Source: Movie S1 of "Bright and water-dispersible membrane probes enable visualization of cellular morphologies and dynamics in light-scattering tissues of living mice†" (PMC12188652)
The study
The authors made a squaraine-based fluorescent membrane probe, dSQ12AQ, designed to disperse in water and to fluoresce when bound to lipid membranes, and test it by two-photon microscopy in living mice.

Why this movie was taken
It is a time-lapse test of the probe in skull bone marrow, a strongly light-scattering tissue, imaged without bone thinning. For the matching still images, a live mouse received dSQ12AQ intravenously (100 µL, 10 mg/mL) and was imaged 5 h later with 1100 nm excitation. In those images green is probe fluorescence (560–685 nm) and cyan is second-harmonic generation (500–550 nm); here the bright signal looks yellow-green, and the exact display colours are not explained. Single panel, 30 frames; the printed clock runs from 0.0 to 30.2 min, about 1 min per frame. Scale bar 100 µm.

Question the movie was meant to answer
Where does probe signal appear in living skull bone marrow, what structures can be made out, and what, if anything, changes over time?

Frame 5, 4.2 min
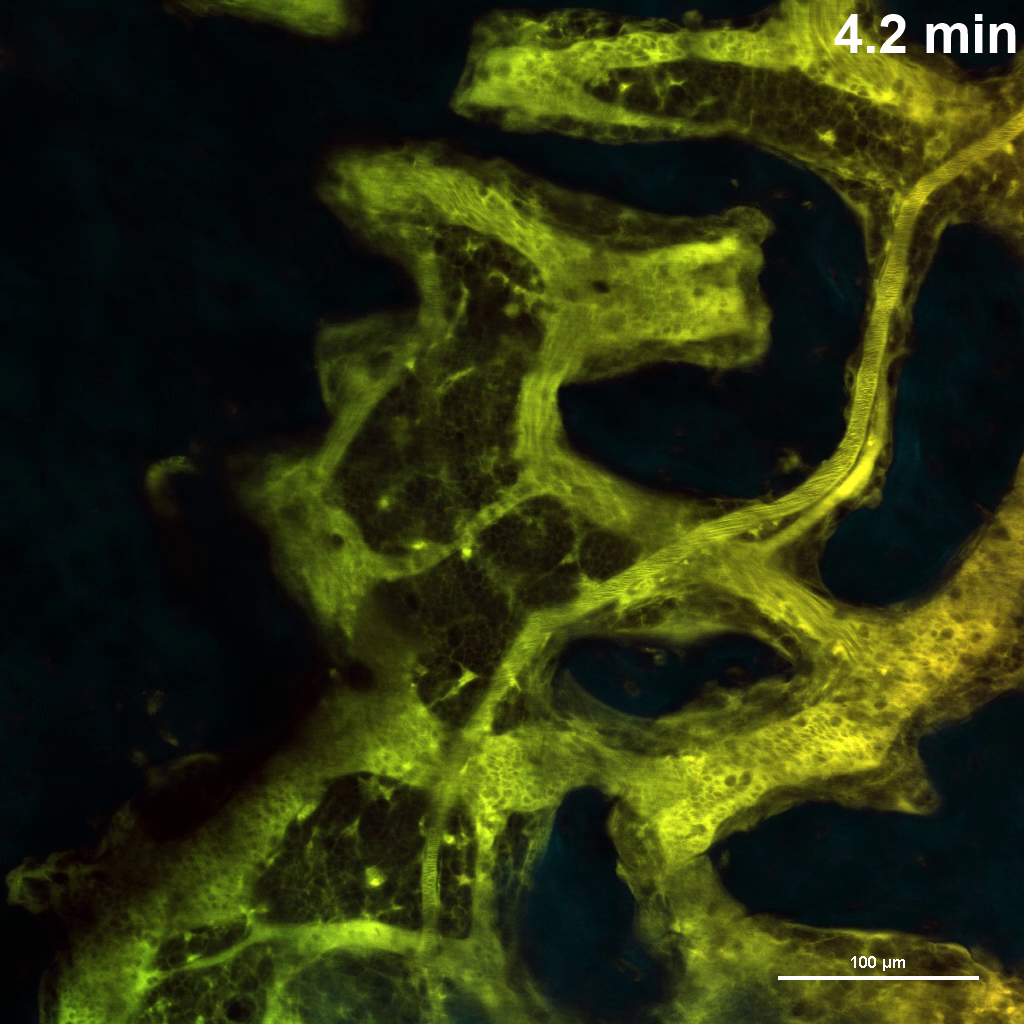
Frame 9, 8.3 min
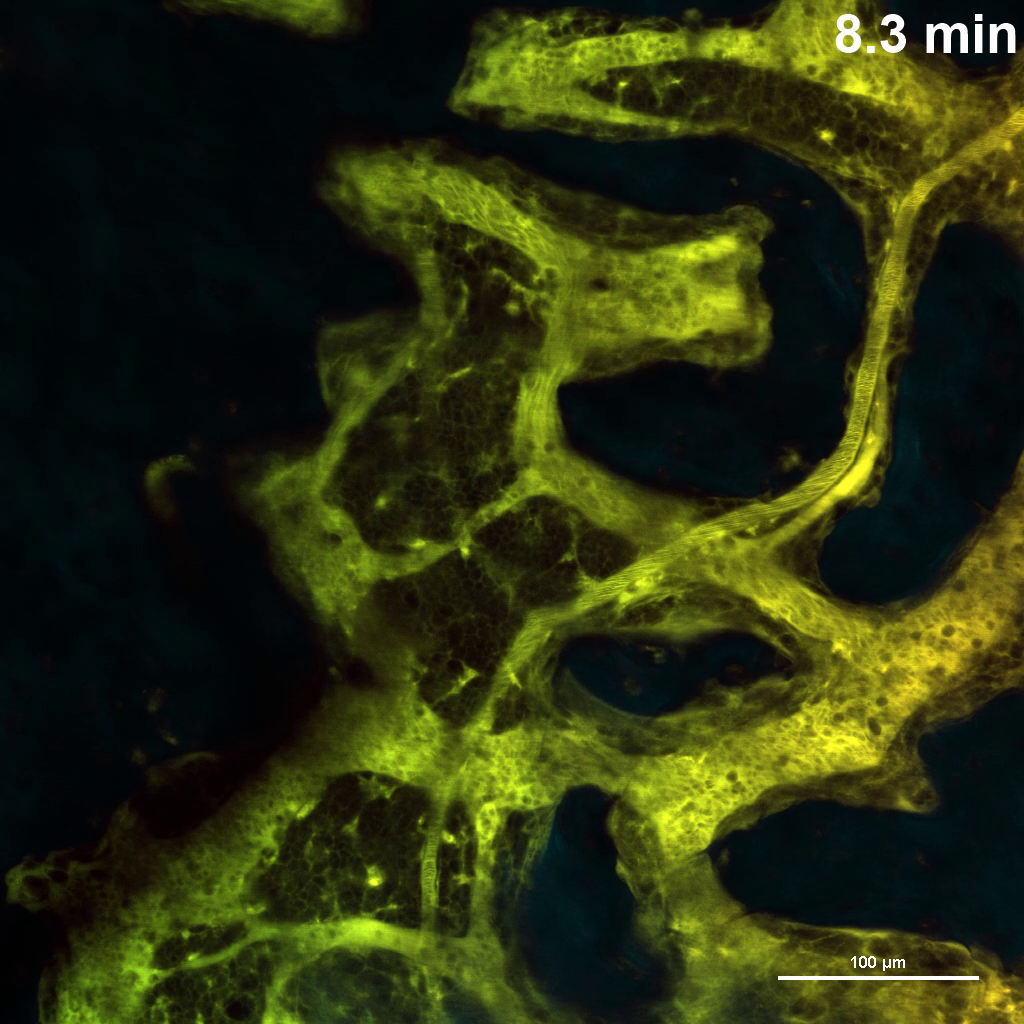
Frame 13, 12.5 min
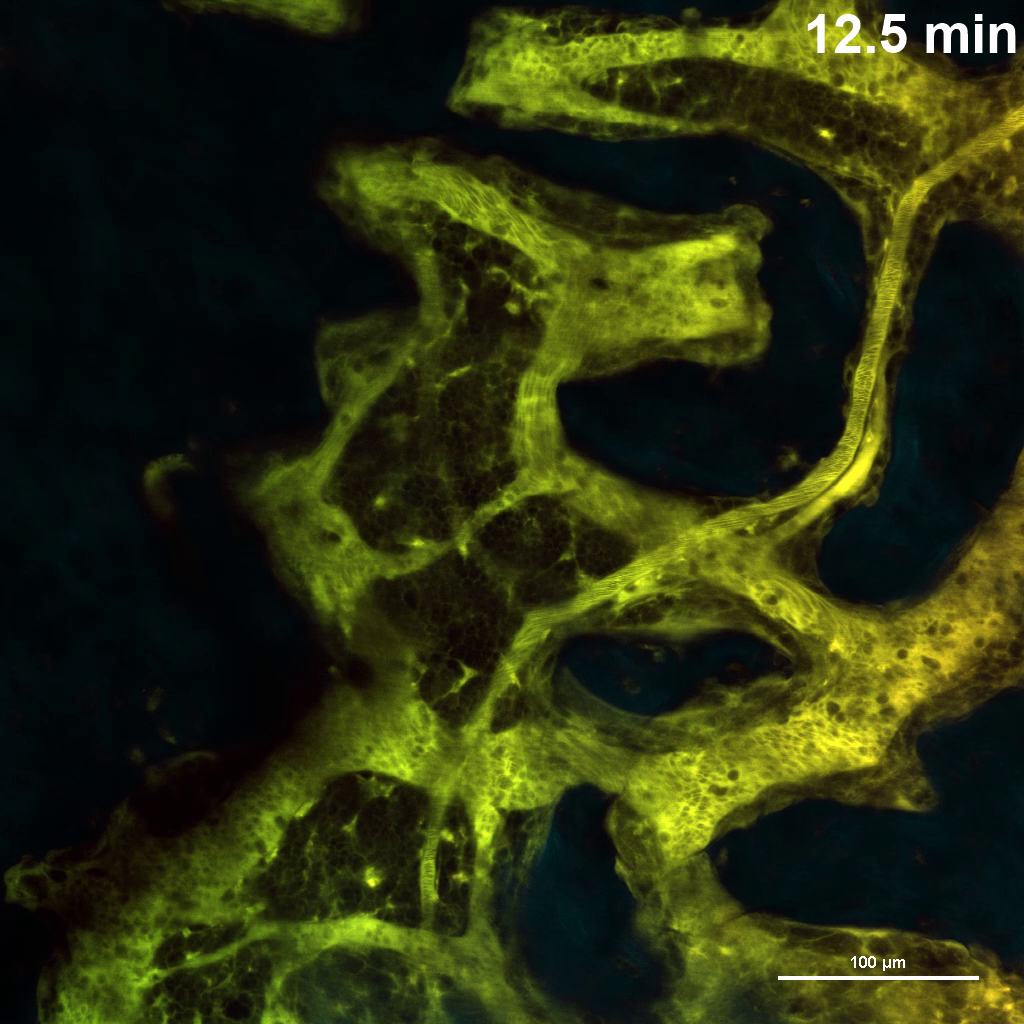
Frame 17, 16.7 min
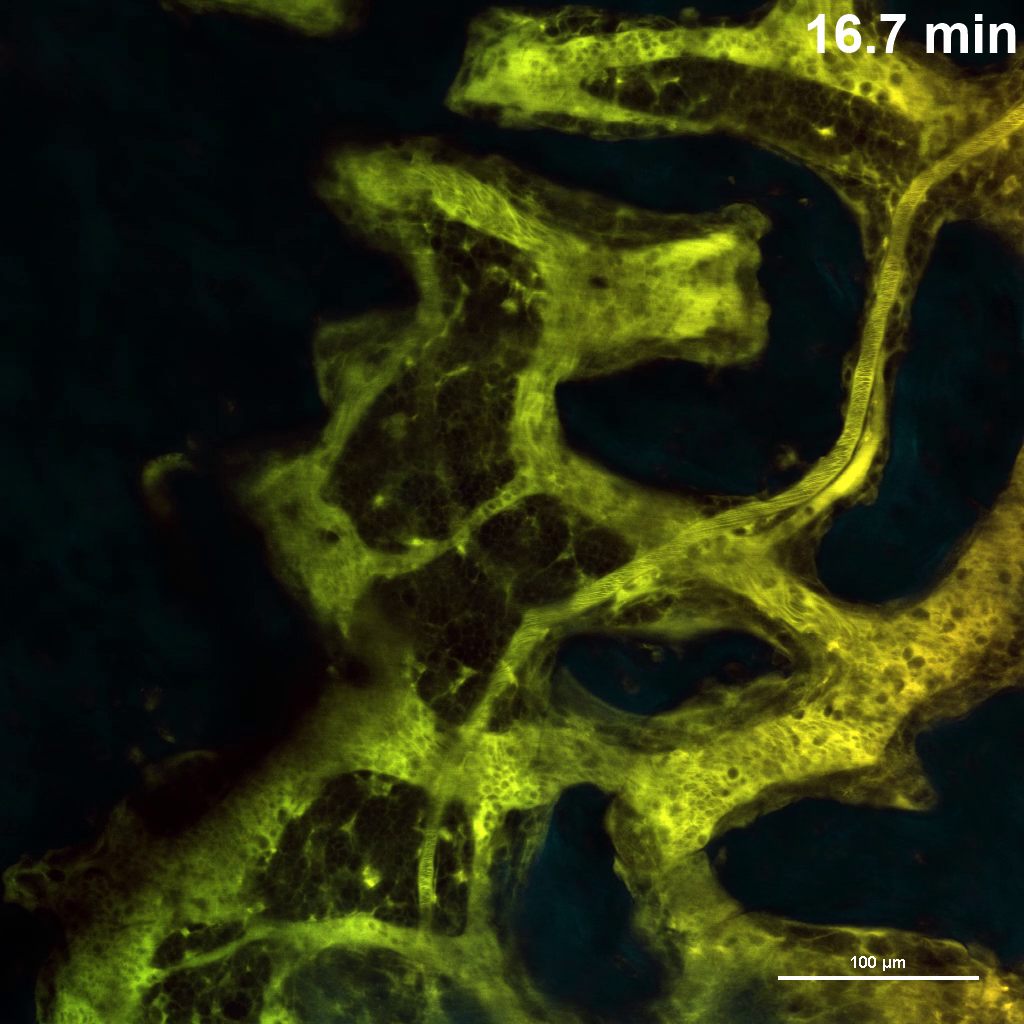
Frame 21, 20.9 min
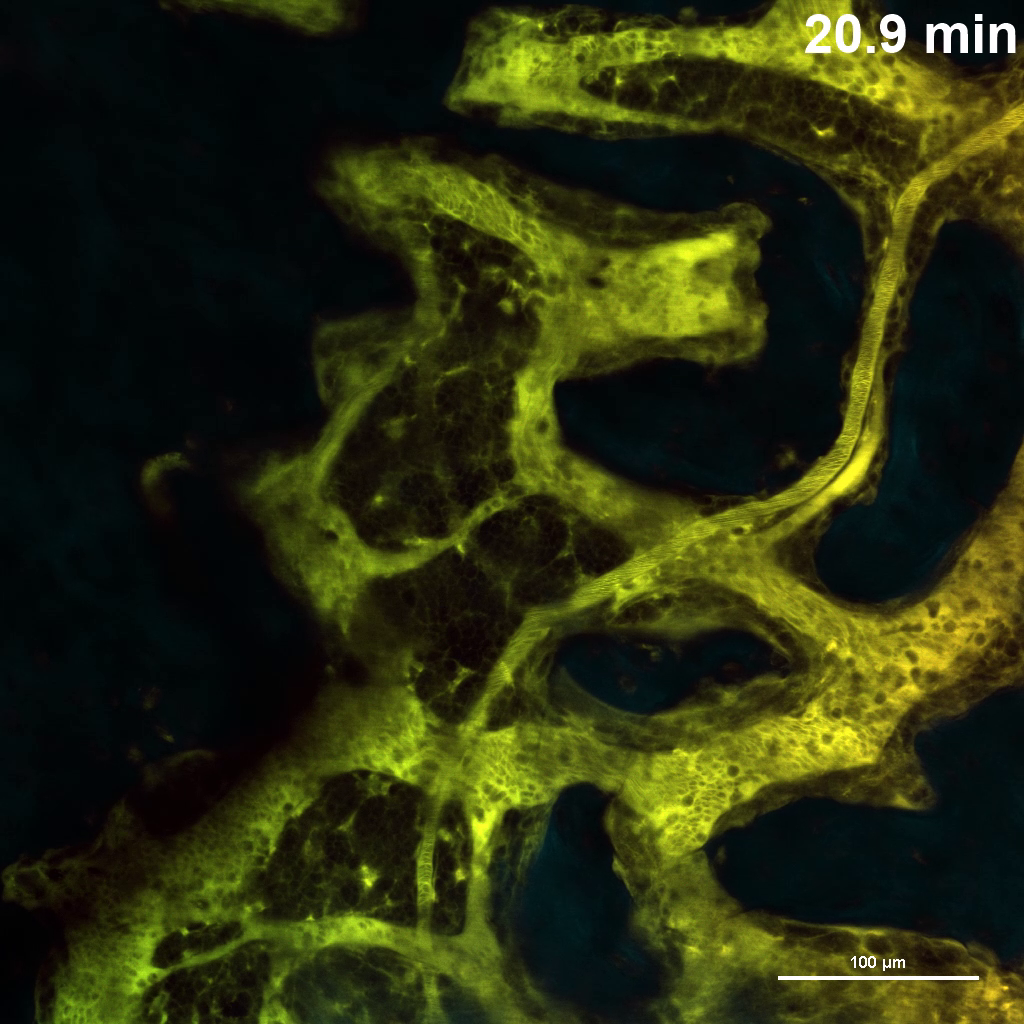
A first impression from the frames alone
Leukocyte-sized, probe-excluding cells progressively accumulate in a marrow sinusoid within half an hour. Seen: distinct round dark profiles are few in the first frames (about 4 to 5 in my earlier counts) and mostly 10 to 17 from 20 min. Several keep the same place across many one-minute frames while the small cells around them are reshuffled. Arrivals are staggered (about 4, 13.6 and 26.1 min), so this is gradual recruitment rather than one shift of focus. Inference: leukocytes, most likely neutrophils or monocytes, are slowing and adhering, or egressing cells are pausing in the lumen. Marrow sinusoids are known to be a site of leukocyte homing and margination, but the cause of a rise during imaging is unexplained. Imaging exposure, anaesthesia or the probe itself could drive it, which matters for a probe meant for live imaging. Slower flow that merely makes cells resolvable would explain shuffling cells but not the ones that stay put.

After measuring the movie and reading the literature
White-cell-like bodies build up in marrow vessel
In one living mouse, the number of large dark round bodies, probably white blood cells, resting in a wide skull-marrow blood vessel roughly doubled or more in half an hour; 16 of 27 that held a place for at least five minutes first appeared after the first five frames, but only 8 of the 27 were still followed in the last frame.

What cannot be tested comes first: there is no cell marker, no z-stack series, no unexposed field and no second mouse. Cell identity rests on size and shape, and cause is open.

Within those limits, the first reader's observation holds. A strict count over the broad sinusoid goes from 4.2 per frame in the first five frames to 11.6 in the last ten. Contrast sharpens by about 18%, inflating such counts; after matching, the right arm still rises (6.2 to 11.2, then 9.4; P=0.0007), but the lower junction alone does not rise significantly.

Temporal medians, which erase flowing cells, go from 9 to 19 profiles for the two regions together. Tracking finds 27 positions held for at least five minutes, against 0.48 by chance. Sixteen of them begin after frame 5, and 12 span ten minutes or more. Only 8 are still followed at frame 30, so cells are lost as well as gained, or the detector drops them. 'Accumulate' should be read as a net rise with turnover. Some tracked profiles creep up to 10 µm while nearby edges hold to 0.3 pixel, and a few elongate. This speaks against a single shift of focus, although modest axial drift remains possible.

The other marrow movie seems to be a second depth of the same recording. Its mid sinusoid rises modestly (P=0.03 after matching). Its neck fills by eye, but my count there is flat. It is supporting, not independent, evidence.

Slower flow may contribute: small profiles become more countable, and texture in narrower parts becomes less streaked and more persistent. Yet raw frame-to-frame similarity in the right arm falls, so that blood is not stagnant.

The source paper already shows this sinusoid in Fig. 3b, at 1.0, 4.2 and 6.3 min, with a slow and a stationary cell called likely white blood cells. It reports no change in number in what I read, and the panel ends before most of the rise. Outside it, the nearest paper I opened found more neutrophils in skull-marrow vessels after CXCL1 or AMD3100. What remains new is a rise during imaging without a deliberate stimulus, in one animal.

Leukocyte arrest is the best reading, about 70%. Scalp and periosteum were removed, and another group waits a week for surgical inflammation to settle, so surgery is an ordinary candidate. Probe, laser and anaesthesia are untested. An unexposed neighbouring field and an inert dye would decide.

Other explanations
(a) Axial drift into a plane already holding the cells, about 13%. For: 3-4 µm lateral drift; frames slowly lose correlation with the first (0.994 to 0.944); contrast changes. Against: staggered starts, unequal creep, edges in register, gains at a second depth. Not excluded without z-stacks.
(b) Slower flow making existing cells visible, or jamming, about 12%. For: small dark profiles also become more countable (about 48 to 68); texture coherence falls in neck (0.593 to 0.407) and junction (0.376 to 0.302); mean-subtracted frame-to-frame correlation rises in junction (0.191 to 0.362), mid (0.111 to 0.259) and slightly right arm (0.478 to 0.529). The last is also what arrested cells would produce. Against: right-arm coherence nearly flat (0.391 to 0.361) and its raw frame-to-frame correlation falls (0.85 to 0.79); individual cells hold position while neighbours change.
(c) Contrast or display change alone, about 4%: explains part of the count, but the right-arm rise survives matching.
(d) Registration or repeated frames, about 1%: excluded in practice.

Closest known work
Nearest opened: the source itself, PMC12188652: same vessel, same slow and stationary cells, same white-cell reading. Left as new: only the rise in number over 30 min and the turnover.
Nearest outside: PMC8202015 (opened in passages): LysM-GFP neutrophils in skull marrow; few in vessels after PBS, more after CXCL1 or AMD3100. Same: more intravascular myeloid cells in marrow vessels. Differs: drug-induced, reporter-identified.
PMC8341626 (passages): dextran negative contrast shows dark marrow cells, rolling and transmigration; no progressive luminal build-up in the passages read.
PMC5343427 (passages): scalp surgery can inflame calvaria, hence a one-week wait; no sinusoid build-up shown.
PMC7683517 (passages, review): neutrophil traffic background. PMC3625565 (passages): no matching result. PMC3804935 and PMC5318670 could not be opened, so not compared.

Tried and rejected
A check returned no output. The first blob counter under-detected large cells by eye and picked wall edges; replaced by a ring-contrast detector, whose loose settings still accept wall texture. Measurements against or neutral to my reading: junction per-frame rise not significant; s001 neck count flat (packed cells are visible by eye, but the detector misses them, so neither settles it); right-arm dark-area fraction goes 76 to 92 to 73 per mille with no net rise; strict counts dip in the right arm in the last two frames (7, 7); track occupancy falls at the end; 19 of 27 tracks do not reach frame 30; small-profile counts rise too. Cross-plane correlation permits a small axial drift but cannot size it.

